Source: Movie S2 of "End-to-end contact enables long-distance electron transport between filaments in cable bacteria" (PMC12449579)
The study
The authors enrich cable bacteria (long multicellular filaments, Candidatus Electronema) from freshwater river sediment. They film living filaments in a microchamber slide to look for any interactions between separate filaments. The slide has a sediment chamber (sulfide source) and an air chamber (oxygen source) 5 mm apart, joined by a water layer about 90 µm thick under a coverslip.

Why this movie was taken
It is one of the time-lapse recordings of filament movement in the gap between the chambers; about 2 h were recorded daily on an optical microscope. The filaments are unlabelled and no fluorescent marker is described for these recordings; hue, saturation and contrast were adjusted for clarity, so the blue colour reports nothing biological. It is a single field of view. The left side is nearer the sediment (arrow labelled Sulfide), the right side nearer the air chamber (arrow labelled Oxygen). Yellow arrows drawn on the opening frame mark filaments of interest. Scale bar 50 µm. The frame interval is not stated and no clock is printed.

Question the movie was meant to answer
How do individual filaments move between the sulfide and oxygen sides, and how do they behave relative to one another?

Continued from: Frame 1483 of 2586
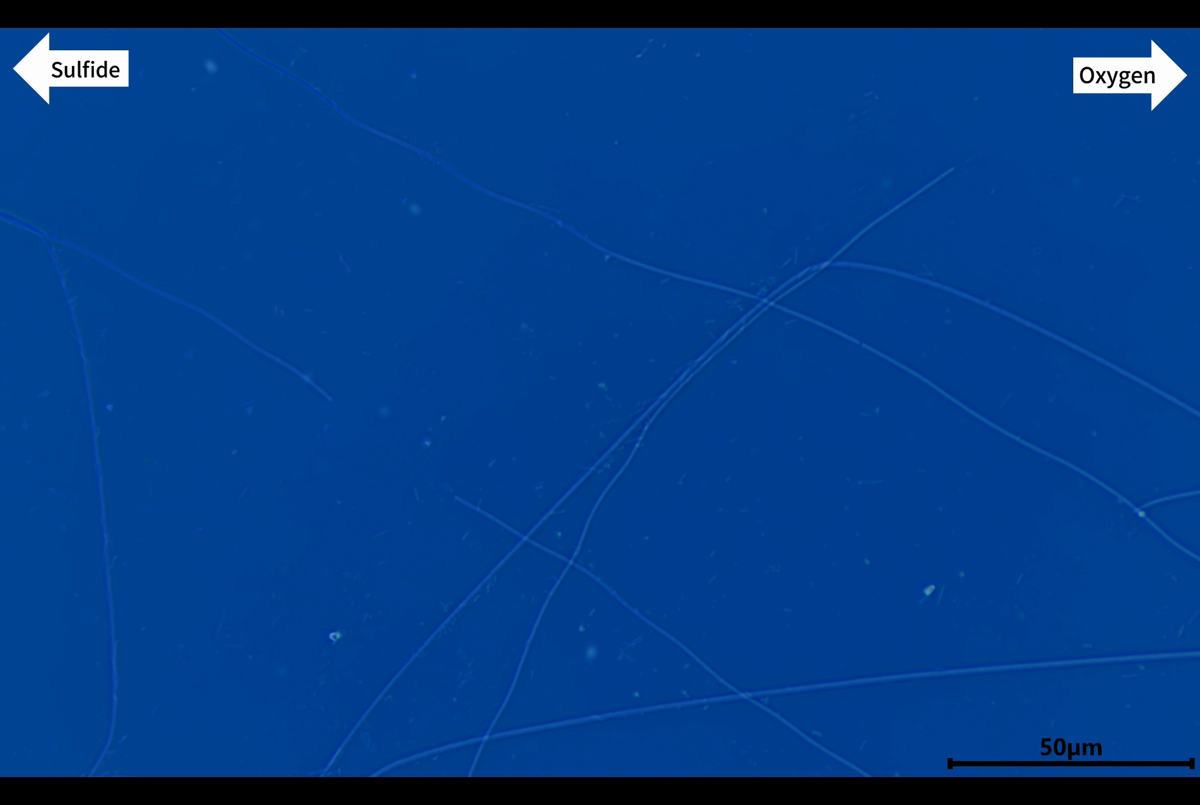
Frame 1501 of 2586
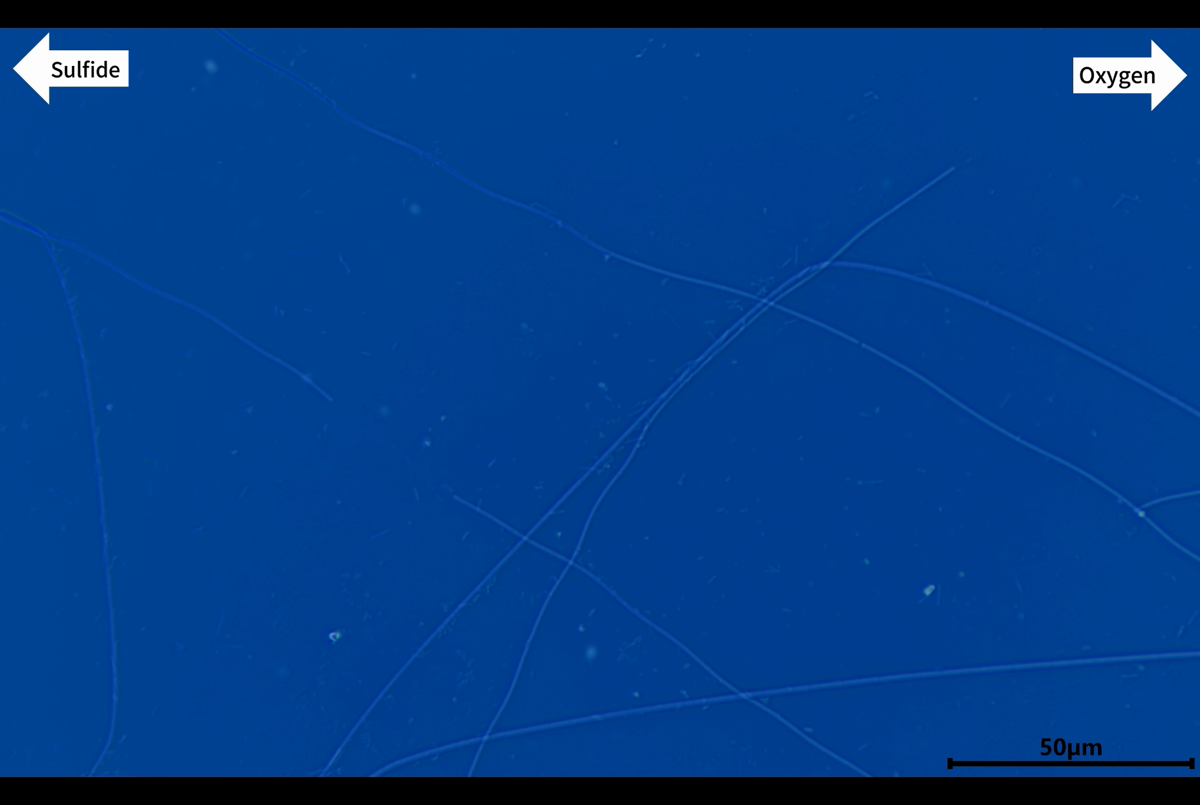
The two marked filaments are already slightly apart, with a gap of about 0.7 µm between their tips, and no free tip visibly moves. On the earlier time scale this interval lasts only about 20 seconds, in which filaments creeping at about 0.3 µm per minute would advance just 0.1 µm, at the limit of what can be resolved here. The stillness therefore does not show that any filament has stopped.

It does rule out a rapid response in this window: neither marked filament springs back, buckles or slides past its partner, and no other filament switches to the much faster gliding known from other work. With no stored tension evident at the newly parted ends, a stiff bond between the end cells is unlikely, although soft slime could stretch unseen across so small a gap.

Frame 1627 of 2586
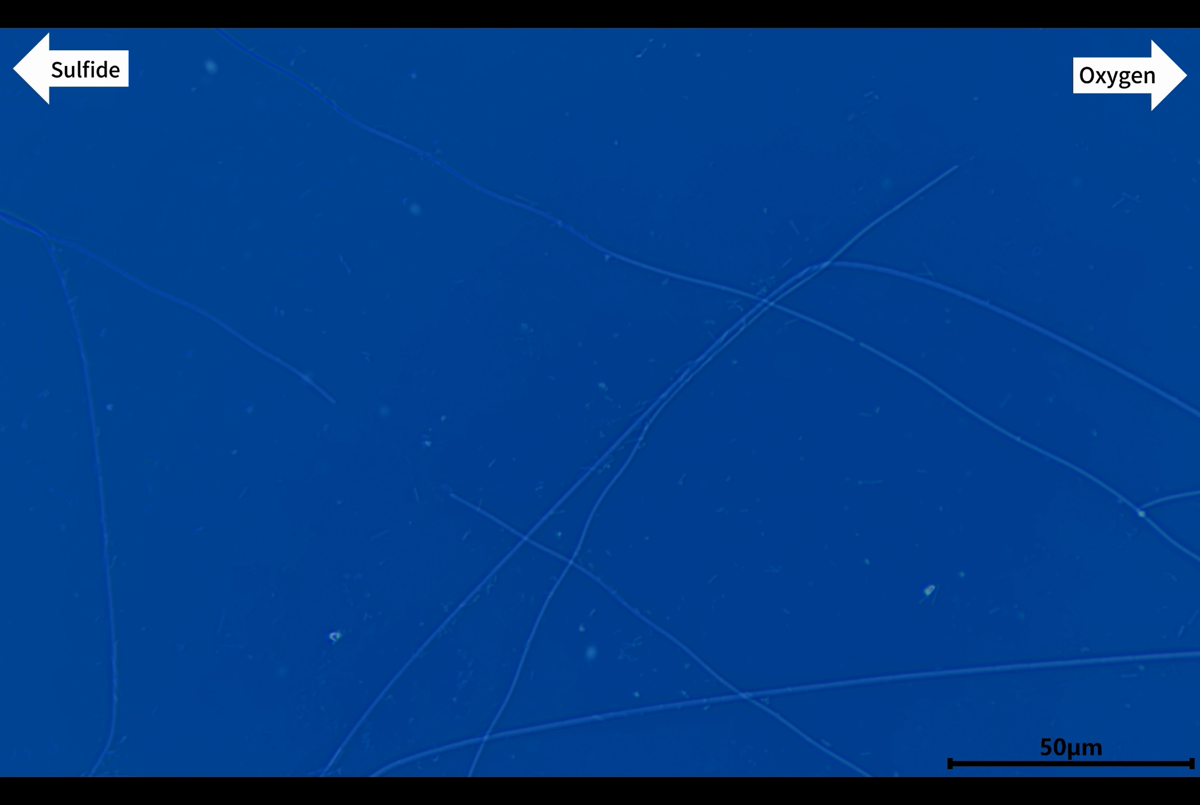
The gap between the marked filaments widens gradually, from about 0.7 to 1.3 µm, with no snap or recoil. The sulfide-side filament backs about 1 µm toward sulfide, while its partner still advances about 0.4 µm in the same direction and slows. The oxygen-side filament has therefore not reversed: it trails behind a partner that outruns it. This weakens permanent fusion or strong adhesion and favours a temporary meeting ended by the reversal of one filament. Thin slime could bridge the gap unseen, and brief electron exchange during contact was never tested.

The mid-field end moves about 1 µm toward sulfide, sustaining its reversal. Opposite it and roughly in line, the free end nearer sulfide glides just under 1 µm toward oxygen, leaving some 30 µm between them. The paired filaments' tip also gains just under 1 µm, and the crossing filament's end at the oxygen edge draws back under the marked filament. Direction thus differs between filaments and can switch within each, so the gradients alone do not set it.

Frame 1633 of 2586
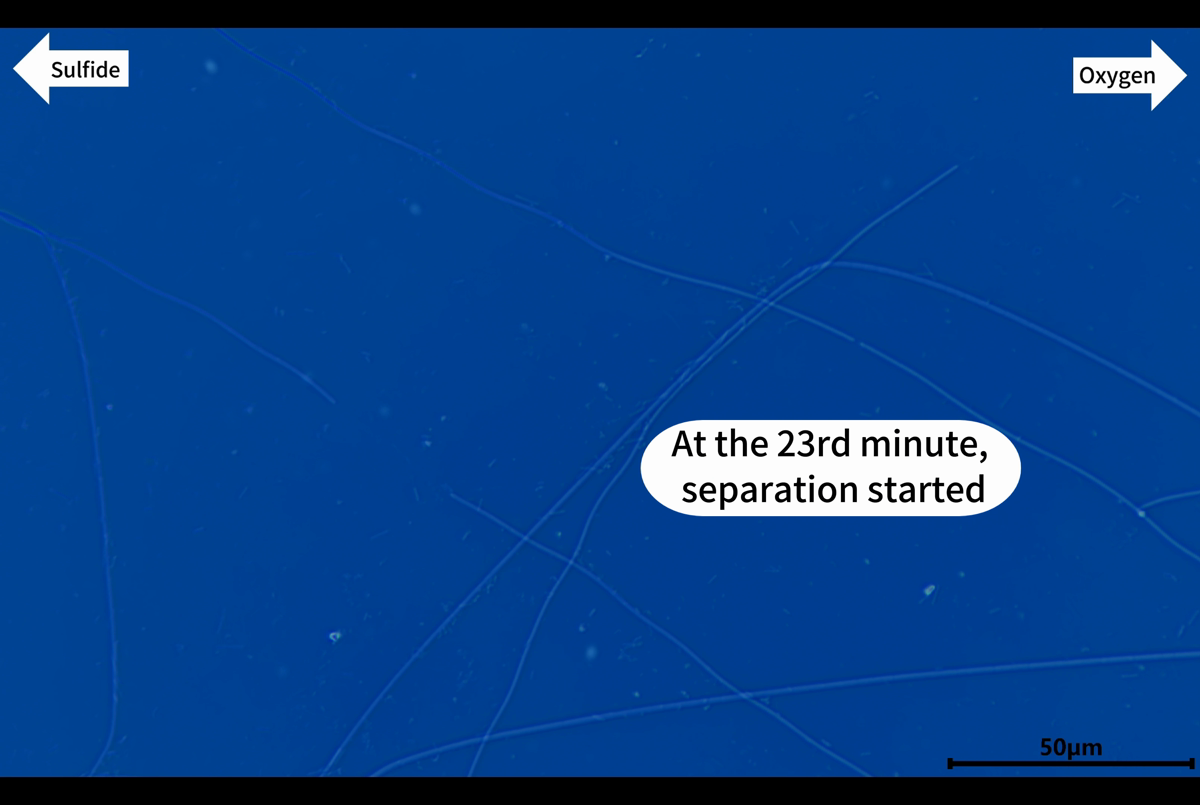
The two filaments are still parting, but nothing visibly moves in these few seconds: the break stays at about 1.3 µm, with no recoil and no thread visible across it. The authors' caption places the start of separation at the 23rd minute, though a gap was already resolvable some 250 frames earlier.

The two captions suggest a revised time scale. Tip speeds per frame show no common jump, so the frames are probably evenly spaced, and if both moments count from the opening frame and fall while their captions are showing, each frame takes about 0.8 seconds rather than the 1.1 used so far. The 9th minute then falls almost exactly where the visible gap closed. Contact without a gap would have lasted about 9 minutes, and creeping speeds rise by roughly two fifths, to about 0.3 to 0.6 µm per minute. If the authors meant the first parting itself, the frames would be nearer 1 second apart.

The contact is thus reversible. The sulfide-side filament switched gliding direction while the two were touching, but whether its partner triggered this, or the end cells exchanged electrons first, cannot be seen.

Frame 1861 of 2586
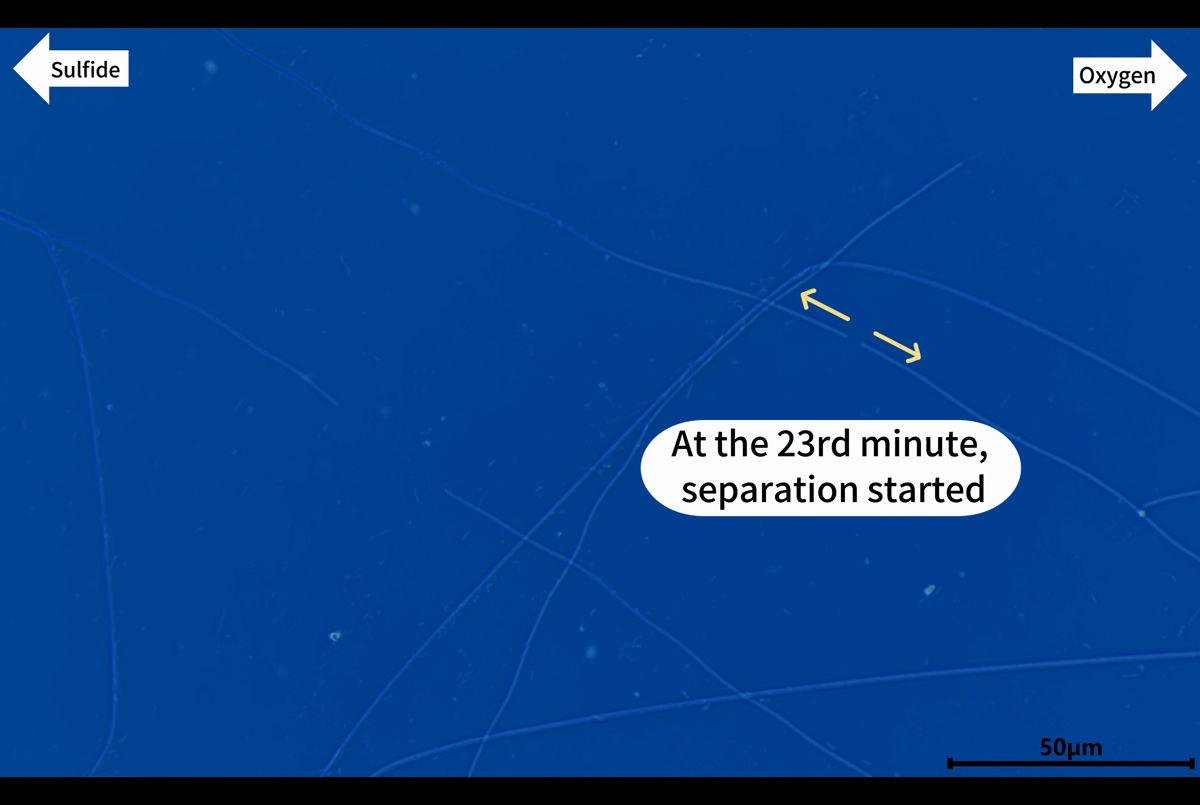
The two filaments are separating steadily, at first only because the sulfide-side one glides back along its own path. Its tip retreats about 1.5 µm, at roughly 0.5 µm per minute on the revised time scale, and the gap widens from about 1.3 to 3.2 µm. The oxygen-side filament creeps on toward sulfide by another 0.1 µm or so, comes to rest, and late in the interval turns back, its tip retreating about 0.4 µm. By then the gap is already about 2.4 µm and some 6 minutes have passed since the ends parted, so its reversal is not an immediate reaction to touching or letting go. The authors' arrows, pointing both ways, now match what both filaments do.

Neither end recoils, and the partner is not dragged along, which argues against a strong bond, though weak slime could have stretched or broken unseen.

Reversals also occur in filaments with no visible end-to-end contact. The mid-field end continues about 1.5 µm toward sulfide and the free end opposite it about 1 µm toward oxygen, leaving about 28 µm between them, while the paired filaments' tip still creeps toward oxygen.

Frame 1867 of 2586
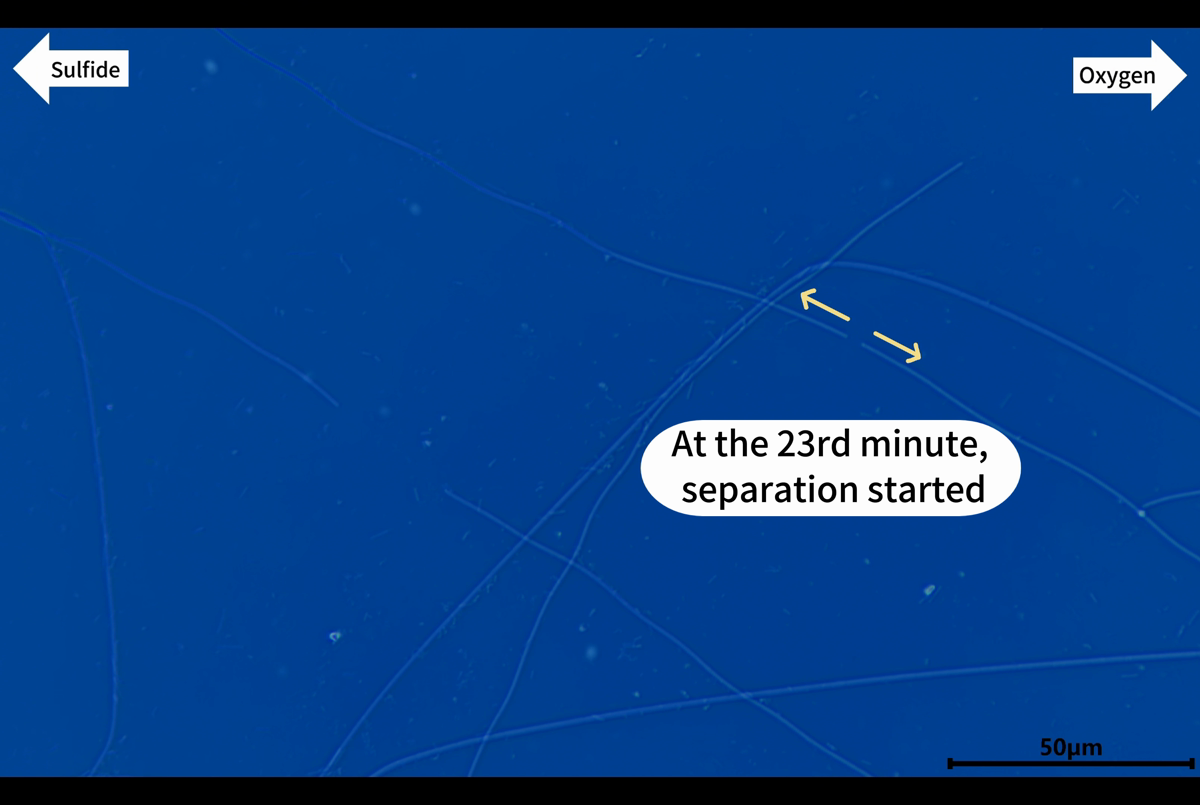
The two filaments stay apart, and neither visibly moves in this interval: the gap holds at a little over 3 µm, with both ends still nearly in line. On the revised time scale only about 5 seconds pass, in which creeping at roughly 0.5 µm per minute would shift a tip by about 0.04 µm, well below what can be resolved. The stillness therefore does not show that either filament has stopped backing away.

Neither end springs back, bends or swings aside, so the free ends show no sign of stored tension this long after parting. The other free tips also keep their places, and none switches to fast gliding. Whether the partner's newly begun retreat is sustained needs a longer interval; a lasting retreat by both would be compatible with a shared response to contact, though it would not prove signalling.

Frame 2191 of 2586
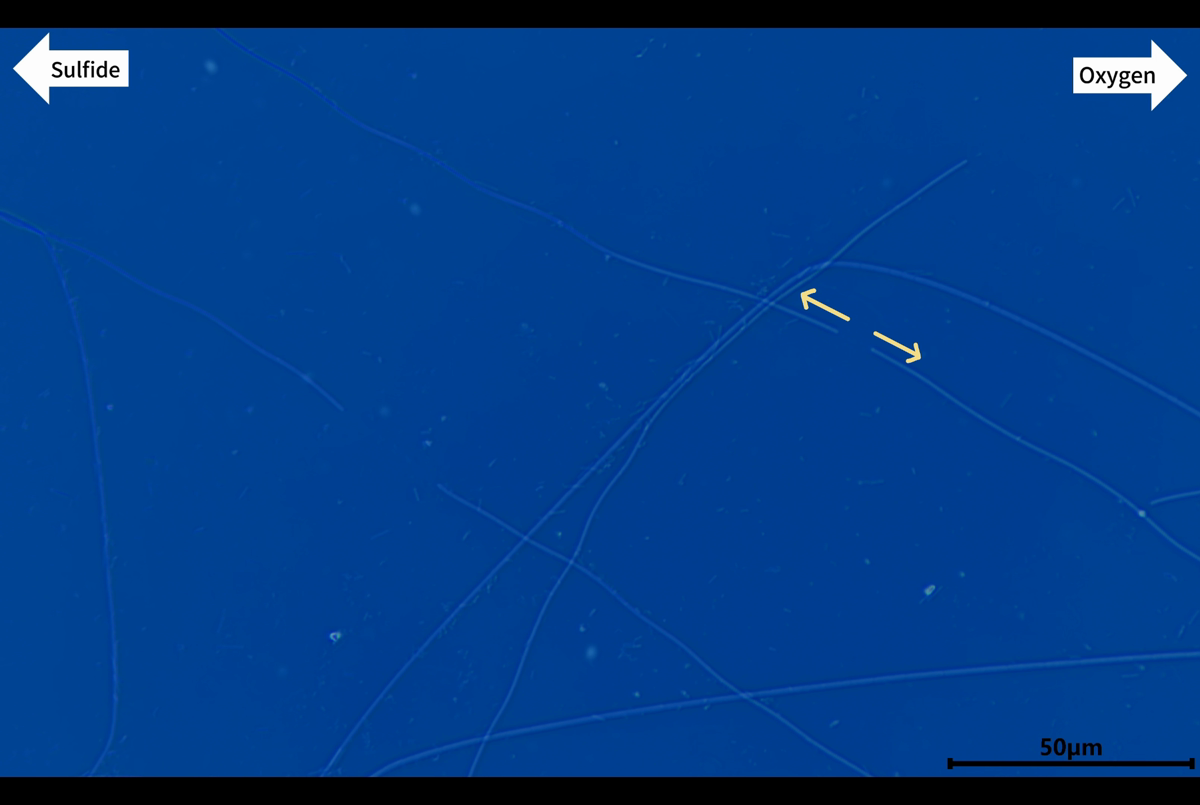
Both marked filaments are now clearly backing away from their meeting site. Each tip retreats roughly 2 µm along its own path, widening the gap from about 3 to 7.5 µm, at a steady 0.5 µm per minute or so over 4 to 5 minutes. Fine texture along the oxygen-side filament shifts toward oxygen with its tip, so the whole filament is gliding back and the end is not merely shortening. A shared response to contact could produce retreat by both, but the partners turned several minutes apart and filaments elsewhere also reverse, so coincidence remains at least as likely.

At the oxygen-side edge, the end of the filament that had crossed this one and drawn back now clears its flank, backing a little under 2 µm toward oxygen. The crossing was therefore temporary and not a branch.

The mid-field end and the one opposite keep approaching, now nearly 25 µm apart, while the paired filaments' tip gains about 1 µm. Opposite movements again rule out simple drift.

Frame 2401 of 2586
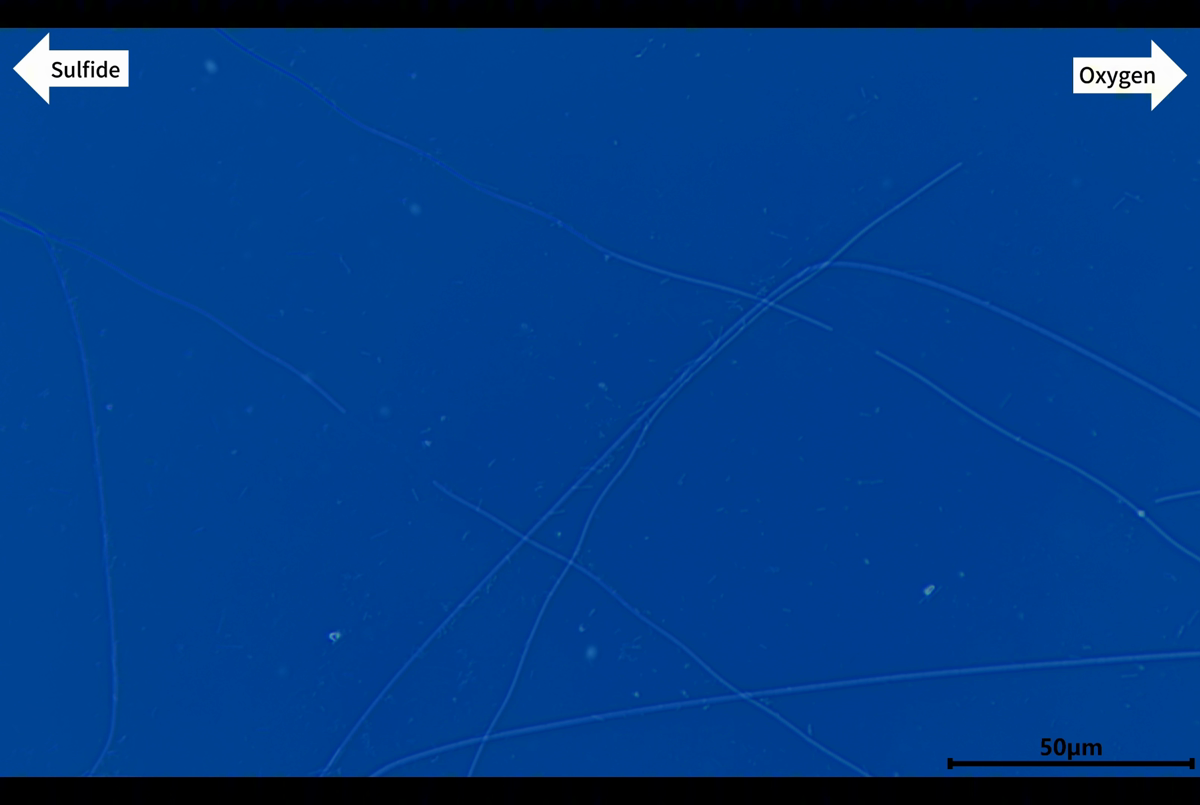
Both marked filaments keep gliding away from their meeting site, so each reversal is sustained rather than a brief recoil. Each tip withdraws by a little over 1 µm along its own path, at a little over 0.4 µm per minute on the revised time scale, and the gap of roughly 10 µm now exceeds the 7 µm at which the movie began. With no return or thread visible between them, the contact left no lasting bond, though any electron exchange while they touched remains untested.

The paired filaments' free tip, which had crept toward oxygen throughout, pauses and then backs toward sulfide by about 1 µm late in this interval. Its tip meets no other filament end, so tip contact is not required for reversal, although its flank lies beside a neighbour. A tiny rod, probably a small bacterium, lies about 3 µm ahead of the tip and stays where it is as the tip withdraws. Spontaneous switching, or a response to local chemistry, therefore remains a serious alternative to contact signalling for the marked pair.

The mid-field end and the one opposite continue closing, to about 23 µm.

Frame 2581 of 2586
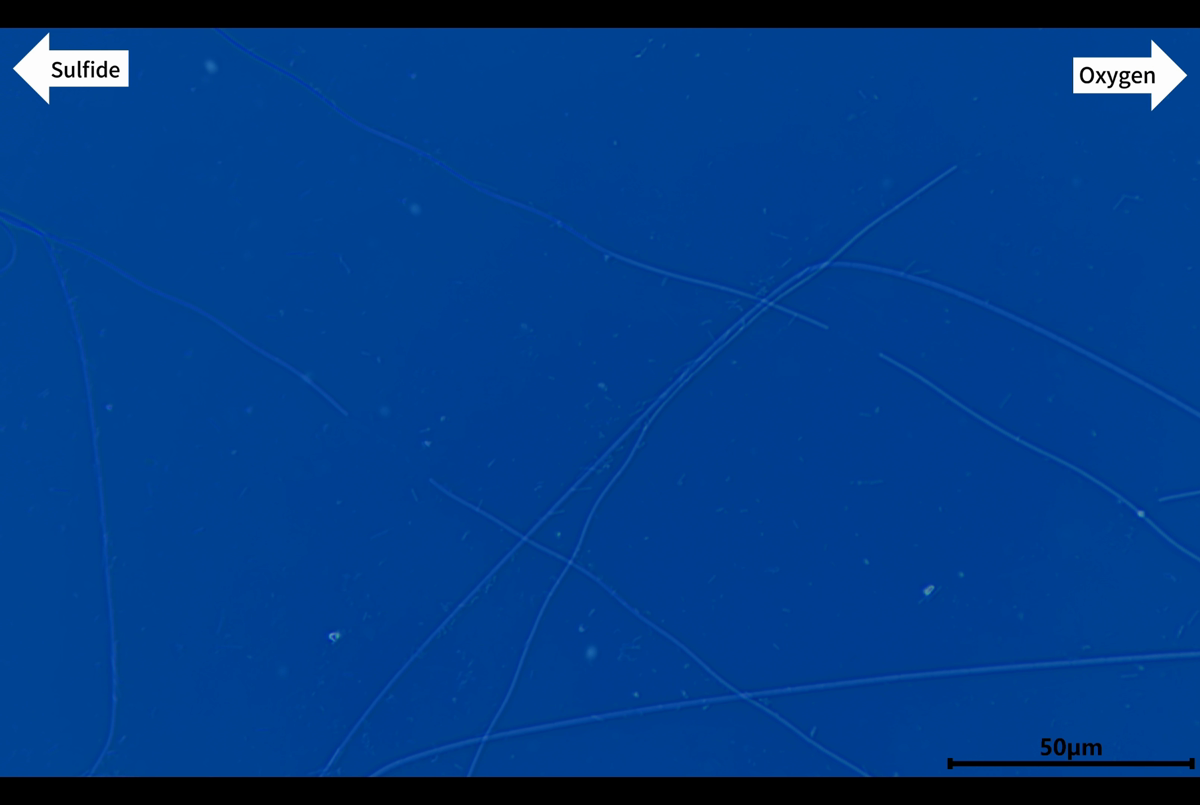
The marked filaments keep gliding apart without either turning back: each tip withdraws a little under 1 µm in somewhat over 2 minutes, at roughly 0.4 µm per minute, and the gap reaches about 12 µm. The encounter was thus a slow approach, a meeting, a joint slide toward sulfide while in contact, a parting led by the sulfide-side filament, and a later reversal by its partner. Contact could have triggered the first reversal, but the movie does not show that, nor that the cells exchanged electrons.

The paired filaments' free tip withdraws about another 1 µm toward sulfide, confirming a true reversal without visible tip contact; independent switching therefore remains a serious alternative. The mid-field end and the one opposite close to about 21 µm, too far apart to show whether meeting would turn them as well.

At the sulfide-side edge, a small curved loop pushes into view beside the filaments there, bulging inward by about 3 µm in roughly the last minute, several times faster than the tips creep. It is probably part of a filament bending as it glides, perhaps where its movement is blocked, although its ends lie out of view.

